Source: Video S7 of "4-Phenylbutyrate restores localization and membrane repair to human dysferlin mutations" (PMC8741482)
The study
Dysferlin is a muscle membrane protein involved in plasma membrane repair, and its loss causes muscular dystrophy. The authors test how patient missense mutations affect human dysferlin and what candidate drugs do to the mutant proteins.

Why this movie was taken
It is one of a set comparing wild-type and mutant dysferlin, with vehicle (DMSO) or drug. Dysferlin-deficient mouse GREG myoblasts were transfected with human dysferlin L1341P, sorted, differentiated into myotubes and treated with 1 mM 4-PBA for 24 h. The bath contains 1 mM calcium and FM1-43 (green), a dye that normally cannot cross the membrane; dye signal inside the cell reports entry after injury. A 405 nm laser wounds the membrane for 5-10 s; the white arrow marks the wound site. Single confocal view at room temperature, starting before wounding, 1.1 s per frame for about 3 min. No scale given.

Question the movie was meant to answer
After a laser wound, how much dye enters this treated mutant myotube, where, and over what time course?

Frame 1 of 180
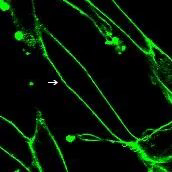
The central myotube is intact and excluding dye. Myotubes form by myoblast fusion and usually carry several nuclei, though none is outlined here. FM1-43, which fluoresces strongly only in lipid, stains the plasma membrane as two thin lines flanking a dark interior. The ER, mitochondria and other internal membranes between those lines would also take up the dye if it could reach them, so their darkness means the barrier is holding.

A tear would let in dye and calcium together. In healthy muscle, calcium entry is known to recruit dysferlin, a C2-domain protein of the sarcolemma and vesicles, which works with annexins and other partners to bring membrane to the wound and reseal it. In other muscle cells L1341P dysferlin is missing from the sarcolemma and aggregates in the ER [PMC3502493]; 4-PBA, a chemical chaperone, may let more of it reach the surface. Dysferlin is not visible here, so its function must be inferred from how far dye spreads and when entry slows.

The arrow marks the intended wound on one flank, where the membrane is still continuous. The neighbouring myotubes are outlined too, with brighter staining where membranes crowd together at junctions. One neighbour already has a stained interior, either because the optical section skims its surface membrane or because it has already taken up dye. The small, solidly stained round bodies are much narrower than the myotube, so they are probably fragments of dead cells rather than whole cells.

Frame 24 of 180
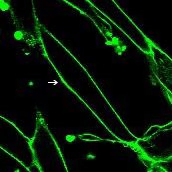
The laser has injured the myotube at the targeted flank, and the membrane there is already responding, though the interior still holds almost no dye. At about 11 s the FM1-43 signal along this flank drops by nearly a tenth for a single frame while the opposite flank is unchanged, as expected if the pulse bleached dye in the membrane it struck. From the next frame the membrane beside the arrow brightens and thickens over a short stretch, gaining about half again in signal by 25 s. Dye is probably reaching lipid just under the sarcolemma, or membrane is folding or vesicles are gathering there. The timing and the unchanged opposite flank argue against a focus shift.

No plume spreads into the cytoplasm, so any breach is small. It is too early to credit mutant dysferlin, rescued by 4-PBA, with resealing.

At the myotube's lower junction, a neighbour's thin edge, already looped at the start, bows farther outward by about 12 s and then begins to sag. Its bulging begins before the laser and far from the wound, so it is probably ordinary protrusion or membrane blebbing rather than a wound response.

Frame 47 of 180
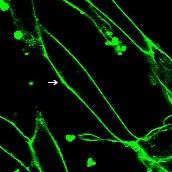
The myotube still keeps almost all the dye out, about 40 s after the laser pulse, and what staining it has gained lies mostly at the targeted flank. From about 30 s the FM1-43 signal beside the arrow broadens inward into a small fuzzy patch, which extends both ways along the flank while the opposite membrane stays thin. Dye is probably binding lipid just beneath the sarcolemma, or membrane is folding or gathering there. From about 45 s a very faint haze and one dim spot deeper in rise just above noise, the first sign that dye has reached internal membranes.

A large open tear would be expected to feed a widening zone of stained internal membranes at once, and none has formed. The breach could be tiny or already partly plugged; repair by 4-PBA-rescued L1341P dysferlin cannot yet be inferred.

The neighbour's bowed edge gradually flattens, and another loop appears farther along. Such reversible movement fits ordinary edge ruffling or blebbing, separate from the wound.

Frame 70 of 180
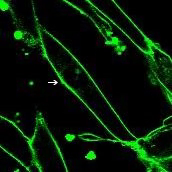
The myotube now lets dye reach its deeper membranes, though most of the interior still excludes it. Between about 51 and 76 s, FM1-43 staining becomes a sparse, grainy haze just inside the targeted flank, on both the tip side and the far side of a dark zone lying directly beneath the wound. The dark zone is probably a nucleus, with little membrane for the dye, and the haze around it probably ER, mitochondria or vesicles. The dim spot at this zone's deeper edge brightens several-fold and becomes the brightest internal feature; it could be a dye-loaded organelle above or below the nucleus, or a fold of the nuclear envelope.

The haze on the tip side grows about twice as fast as in the previous interval but stays near wound level, while the far taper remains dark. That fits a small or partly plugged opening, and the continuing gain means full resealing is not shown. A neighbour that was stained from the start gains a little, but one with a dark interior hardly changes, so endocytosis or focus drift is unlikely to explain most of the gain.

At the lower junction, a small rounded bump forms on the neighbour's edge, supporting reversible blebbing or ruffling.

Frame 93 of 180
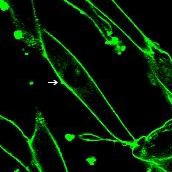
The myotube is still taking up dye, steadily and locally. Between about 76 and 101 s, the FM1-43 haze becomes denser at both ends of the dark oval under the wound and reaches partway across the cell, while the far taper still excludes dye. Dye entering through a small leak would probably be captured by nearby ER, mitochondria and vesicles, which would keep its spread short. The oval is probably a nucleus, whose interior offers little membrane for the dye.

Two compact spots lie within the oval's outline. The one near its deeper edge peaks at about 82 s and then dims; a second, nearer the centre, brightens to a peak at about 93 s and is nearly gone by 96 s. Loss within about 2 s suggests a mobile dye-loaded organelle moving past the nucleus or out of the optical section, although a nuclear-envelope fold or nucleolar staining is possible.

The patch scarcely grows at the arrow but thickens slightly farther along the flank, so the opening itself shows no sign of widening. Whether it has resealed is unresolved.

At the lower junction, the neighbour pushes out a broad, thin-edged bulge on its lower side from about 86 s, with a dark gap beneath its membrane. This looks like a bleb, with membrane lifting off the cortex; nothing links it to the wound.

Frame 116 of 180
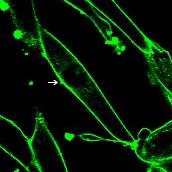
The myotube keeps gaining dye, and its stained membranes now lie on both sides of the dark oval at wound level. Between about 101 and 126 s the FM1-43 grains become denser toward both ends of this oval, gaining about a quarter to a half in signal and reaching nearly across the cell, while the far taper stays dark. This supports the oval being a nucleus, with dye collecting in perinuclear ER, Golgi or vesicles around it. The spot at its deeper edge goes on fading into a few scattered grains, as a mobile or out-of-plane organelle would.

The wounded cell is also swelling: at wound level it is now about 7% wider than at the start, mostly because the wounded flank has moved outward, while two measured neighbour profiles keep their width. Water following ions through a membrane leak could do this, and contraction could too.

The flank patch keeps its thickness at the wound, arguing against a widening tear. Continued slow leakage fits best, because a neighbour with a dark interior gains almost nothing over the same time.

At the lower junction, the small bump on the neighbour's upper side inflates into a nearly round, dark-centred bleb between about 110 and 121 s, then slows, as expected when pressure pushes membrane off the cortex.

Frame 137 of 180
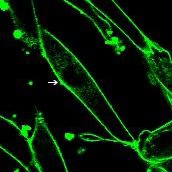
The myotube goes on gaining dye, and on the tip side of the probable nucleus it does so faster than before. Between about 126 and 150 s, FM1-43 staining there rises by about a third and extends toward the myotube's upper tip, while the gain on the other side slows. The oval itself stays dark and the far taper nearly so. This still fits dye held in perinuclear ER, Golgi or vesicles around a nucleus. The scattered grains left from the spot at the oval's edge fade further.

The patch at the wound keeps its thickness, so the opening shows no sign of widening, but rising internal staining without loss from the flank is hard to explain by redistribution of dye already visible there. A small persistent leak is more likely, and the cell keeps widening at wound level, now about 10% over its starting width. Neither resealing nor rescue by 4-PBA is shown.

At the lower junction, the neighbour's bleb stays round until about 135 s, then shrinks to a low, uneven bulge by 150 s. That retraction strengthens the bleb reading: in other cells a cortex re-forms inside a bleb and is thought to be pulled back by myosin [PMC4632591].

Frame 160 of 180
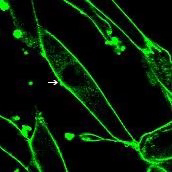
The myotube is still taking up dye between about 150 and 175 s, with no sign of a plateau. FM1-43 staining on the tip side of the dark oval rises by about a fifth, and staining nearer the upper tip by about a third, while the opposite side gains more slowly. The stained grains outline the oval more completely, which strengthens the reading of a nucleus ringed by stained ER, Golgi or vesicles. The far taper still holds almost no dye, and the wound patch has not widened, so there is no sign of a large open tear.

A wound that had fully resealed should stop admitting dye, so the steady rise fits a tiny persistent leak better than complete repair. Some of the spread toward the tip could be dye moving along internal membranes, and endocytosis may add a little. Without an untreated L1341P myotube for comparison, this cell cannot show that 4-PBA restored repair.

At the lower junction, the neighbour's remaining bulge flattens into a smooth contour by about 175 s. That completes the bleb's retraction, probably as the cortex re-formed under the membrane.

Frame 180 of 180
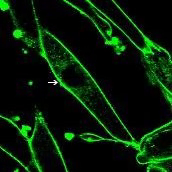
The myotube ends the recording (about 175 to 197 s) still taking up dye. FM1-43 staining on the tip side of the dark, rounded probable nucleus rises as fast as at any earlier time, the upper tip and the far side of the nucleus also gain, and a faint rise begins in the middle of the lower taper. Only the end of that taper stays nearly dark. The wound patch has not widened, and the cell is now about 13% wider at wound level than at the start, which fits slow swelling.

Over the whole movie, uptake was therefore low, slow and mostly perinuclear, without an early flood, but it never levelled off in the three minutes after the laser pulse. A small wound that was largely plugged but still leaked fits best; complete resealing is not supported. Only matched untreated and wild-type myotubes could tie the outcome to 4-PBA-rescued L1341P dysferlin.

At the lower junction, the neighbour pushes out a new round bleb on its lower side from about 189 s, and it is still enlarging at the end. The earlier retraction on the upper side thus did not end the blebbing; probably the membrane there is weakly attached to its cortex at more than one place.

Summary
Muscle cells survive tears by resealing their membrane. In healthy muscle, calcium entering a wound is known to recruit dysferlin, annexins and vesicles. FM1-43 reports the breach because it brightens on reaching internal membranes. Here the treated L1341P myotube begins dark inside. At about 11 s its targeted flank dims for one frame, probably bleached by the laser pulse, then brightens and thickens at once, forming a small fuzzy patch by about 30 s. A faint grainy haze appears inside from about 45 s and grows around a dark oval directly under the wound, probably a nucleus, reaching nearly across the cell by about 126 s. The stained membranes are probably ER, Golgi, mitochondria or vesicles. Uptake continues to the end at 197 s without a plateau, fastest on the tip side of the nucleus, while the end of the far taper stays nearly dark. The patch at the wound does not widen after the first minute and no early flood occurs. This fits a small wound that was largely plugged but kept leaking slowly; complete resealing is not supported. A neighbour with a dark interior gains very little, so endocytosis alone is an unlikely explanation. Dysferlin itself is not visible.

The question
Largely answered for this cell. Dye entry is low and slow: a small patch at the targeted flank by about 51 s (frame 47), a sparse haze at both ends of the nucleus by about 101 s (frame 93), denser grains by about 150 s (frame 137), and more by 197 s (frame 180). Frame 1 gives the dye-free baseline. On the tip side of the nucleus the mean signal rises from about 5 to 61 on the 0-255 display scale, on the other side from about 2 to 37; the end of the far taper stays at 4-5 and a dark neighbour goes from about 5 to 8. The pulse falls just before frame 11, so the internal haze first appears about 30 s after injury, although real time may be longer if imaging paused during the pulse. Companion movies show the range: in one, the same kind of wound floods the cell, reaching about 200 within about 45 s of the pulse; in another, uptake is slow and perinuclear as here. Their genotype and treatment were not confirmed and display settings may differ. One cell without matched vehicle-treated and wild-type myotubes cannot show that 4-PBA rescued repair.

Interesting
1. The wounded myotube widens by about 13% at wound level between frames 1 and 180, mostly after frame 47 and mostly by outward movement of the wounded flank, while two measured neighbour profiles keep their width. Water entry through a leak or calcium-driven contraction could do this. Confidence is fairly high for the widening and low for the cause. Z-stacks, calcium imaging and osmotic protection would test it.

2. Two compact stained spots appear within the outline of the probable nucleus, one peaking at about 82 s and fading slowly, the other peaking at about 93 s and almost gone by 96 s (frames 73 to 88). They may be dye-loaded organelles passing above or below the nucleus, nuclear-envelope folds or nucleoli. Confidence is high that they occur and low for their identity. A nuclear marker and fast z-stacks would test it.

3. A neighbour that was already stained at the start becomes grainier (signal about 40 to 66), unlike the dark neighbour. Its section may skim surface membrane, or it may be endocytosing or already leaky. Confidence is moderate for the gain and low for the cause. Unwounded controls, endocytosis inhibitors and a second, membrane-impermeant dye added late would separate uptake from leakage.

4. At the lower junction, a neighbour blebs, retracts and blebs again: a round bleb on its upper side inflates at about 110-121 s and flattens by about 175 s, and a new one grows on its lower side from about 189 s. Its membrane may be weakly attached to the cortex, through dysferlin deficiency, drug treatment or general stress. Confidence is fairly high for blebbing and low for the cause. Actin imaging, myosin inhibition and comparison across genotypes and drugs, without laser, would test it.

